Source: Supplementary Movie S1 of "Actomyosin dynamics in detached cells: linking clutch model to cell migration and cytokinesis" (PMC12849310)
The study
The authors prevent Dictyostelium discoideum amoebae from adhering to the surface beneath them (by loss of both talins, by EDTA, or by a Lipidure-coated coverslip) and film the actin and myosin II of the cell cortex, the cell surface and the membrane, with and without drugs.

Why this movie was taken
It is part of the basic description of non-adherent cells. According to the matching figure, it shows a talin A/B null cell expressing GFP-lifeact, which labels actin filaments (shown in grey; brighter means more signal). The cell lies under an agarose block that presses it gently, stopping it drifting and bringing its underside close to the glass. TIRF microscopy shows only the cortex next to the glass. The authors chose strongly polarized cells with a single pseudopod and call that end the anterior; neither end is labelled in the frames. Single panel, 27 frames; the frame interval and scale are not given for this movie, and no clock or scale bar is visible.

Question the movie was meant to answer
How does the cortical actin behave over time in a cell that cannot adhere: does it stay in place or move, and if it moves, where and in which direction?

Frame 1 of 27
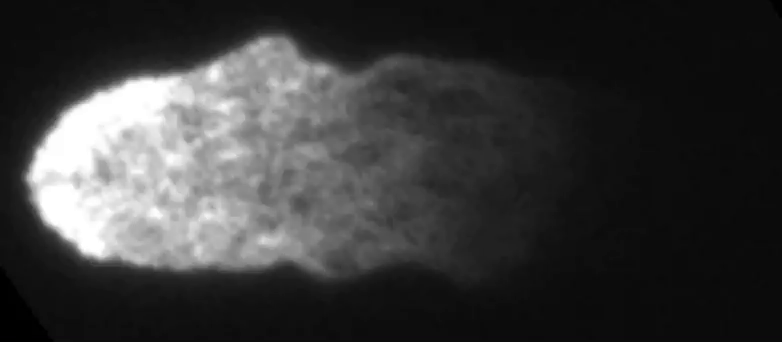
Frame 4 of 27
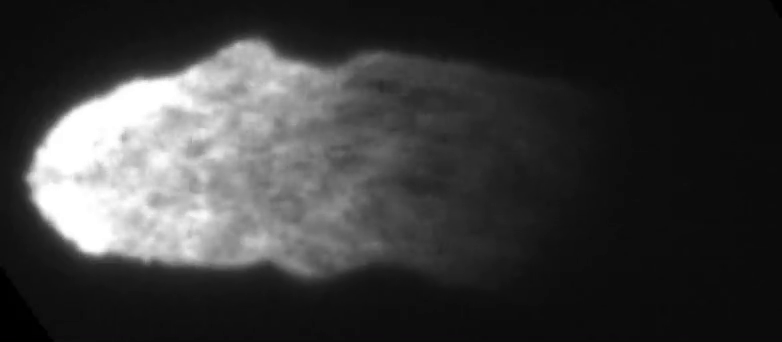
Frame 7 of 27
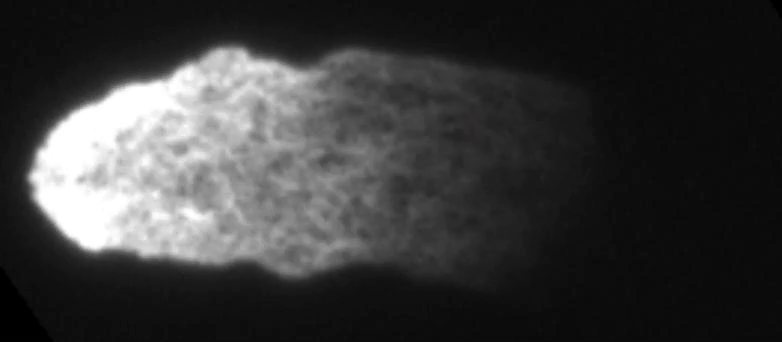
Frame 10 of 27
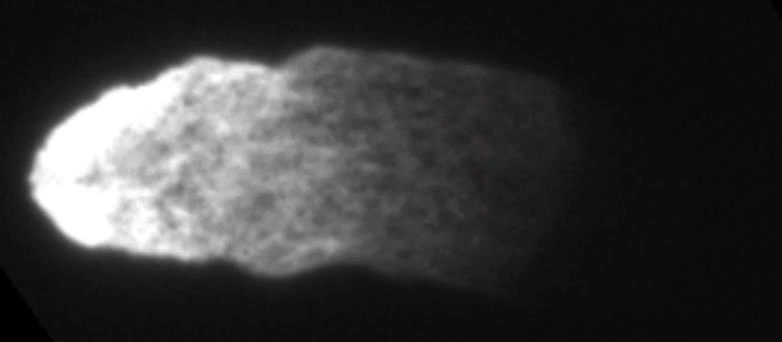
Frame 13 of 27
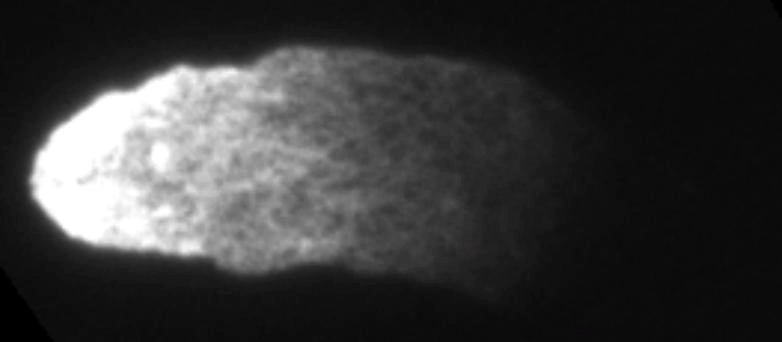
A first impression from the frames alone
Flank notches stay matched to steps in lifeact density, as if the cortex were laid down in separate generations. Seen: in frame 1 the prominent notch lies where brighter posterior mesh meets dimmer anterior mesh. The notch travels to the cap, and in frames 22-27 the saturated flank still ends about at it. A second notch (frames 19-27) also forms at a density step, between older cortex and a pale new lobe. Known: cortical actin usually turns over quickly, which should blur a step in filament density. Inference: the cortex may move as successive plates whose density is set at the front and remembered in transit, by slow turnover, a difference in crosslinking or membrane attachment, or a fold that keeps the plates apart. A simple continuous conveyor would not predict steps that persist and match the shape kinks. Unequal distance from the glass on either side of a kink is the main alternative.

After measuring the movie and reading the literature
A flank notch briefly carries an actin step
In one non-adherent amoeba, one of four dents in the cell's sides clearly carries a step in actin brightness backward for about 13 frames; the step then shrinks while the dent carries on, so the movie does not show the cortex moving as lasting separate plates.

A Dictyostelium cell that cannot grip the glass runs its actin cortex backward like a conveyor, and dents in its sides travel with it. The first reader saw a dent on one flank sitting on a step in lifeact brightness, and proposed that the cortex moves as plates that remember their density. Whether the step is density or distance from the glass cannot be tested here: there is no membrane marker, no bleaching across the step, and no second untreated TIRF lifeact cell.

The step is clear in one of four notches in this one cell. In frames 2-13 the mesh behind that notch is about 1.8 times brighter than the mesh ahead, where the ordinary gradient gives about 1.3. Notch and mesh share a speed, about 9 px per frame, slowing toward the rear. The other three notches show weaker, variable excess of the same sign.

The match does not last cleanly. At 14-30 px depth the excess is gone by frames 16-22 although the notch remains; at the edge a smaller excess persists to the end, and saturation limits what can be read after about frame 18. The late impression that the saturated flank ends at the notch has a simpler cause: that boundary stands at x=165-189 in this band throughout, and the notch drifts to it. The step is slanted and local, not a seam across the cell. Pooled over each flank, notch and step correlate only barely above time-shifted controls.

None of the two testable movies repeats it. In S4 (confocal lifeact, latrunculin) a notch sits at the pale lobe's edge in a few frames by eye, but notches then leave the boundary behind and the correlation is reversed. S2 (myosin II) shows notches without a step. Both are imperfect controls.

The best reading is a continuous conveyor of uneven brightness, about even odds, with height the main rival. Brightness follows the flow for about 6 frames, but in the band where the step is strong this memory is gone by 9 frames. Lifeact recovery half-times of 0.7-1.5 s (Fig. 4E) against a step of about 12 s (27 s per movie, Fig. 1A) argue against remembered probe; this is inference from other cells.

Moving dents are known, in this paper and earlier; old beside new cortex is known from blebs under agarose. What remains is one fading step. Plates: not supported.

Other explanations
1) Height above the glass under TIRF (about 35%): a travelling side bump may also be a ventral dip or rise. For: the step is strongest beside the notch, absent mid-cell, and not repeated in confocal S4. Against: S2's TIRF background shows no step at notches, but it is dim and noisy. Not excluded; no marker.
2) Successive cortical plates from separate protrusions or blebs (about 10%). For: one strong step in 4 notches, weaker ones of the same sign; sharp pale front lobes in S4 with a notch at their edge by eye in a few frames; blebs are known to set new cortex beside an old scar. Against: no seam across the cell at the notch, excess shrinks while the notch remains, S4 notches leave the boundary behind, no scar line seen in S1.
3) Display or saturation (about 5%): accounts for the apparent match in frames 22-27 and may hide a late step, but does not make the step in frames 2-13, where pixels near the notch are below saturation.

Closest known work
Nearest: PMC12849310 (source, opened): co-moving surface waves and actin mesh at equal speed. New here: only a brightness step beside one notch, and its partial loss.
PMC3305346 (opened, passages): curvature waves run front to back in non-adherent Dictyostelium at about 35 um/min; actin motion not measured, so no step.
PMC3770602 (opened, passages): lateral projections move back along the cell while the membrane marker does not; no actin intensity in the passages read.
PMC5532237 and PMC6375592 (opened, passages): blebs under agarose leave an F-actin scar while new cortex forms; the old cortex dissolves rather than both being carried back.
PMC12699424 (opened, abstract only): talA null blebbing. PMC4598863 (not opened, search abstract): formin-derived rear cortex.
Searches for lifeact bias in flowing actin found nothing on point.

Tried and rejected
Match throughout frames 1-27: rejected at 14-30 px depth from about frame 16, though a smaller excess remains at the edge and saturation limits frames 18-27. Saturated flank tracking the notch: rejected, the boundary is nearly fixed. Seam across the cell: rejected, no mid-cell excess at the notch. General rule for notches: not established; S1 barely exceeds the circular-shift null, S4 is opposite, S2 is null. First notch-2 track lost the notch before frame 19 and was redone. Spliced or repeated frames: none seen; mean intensity falls only about 4%. Not testable: height normalisation, bleaching across the step. Literature on lifeact bias by flow: searched, not found.

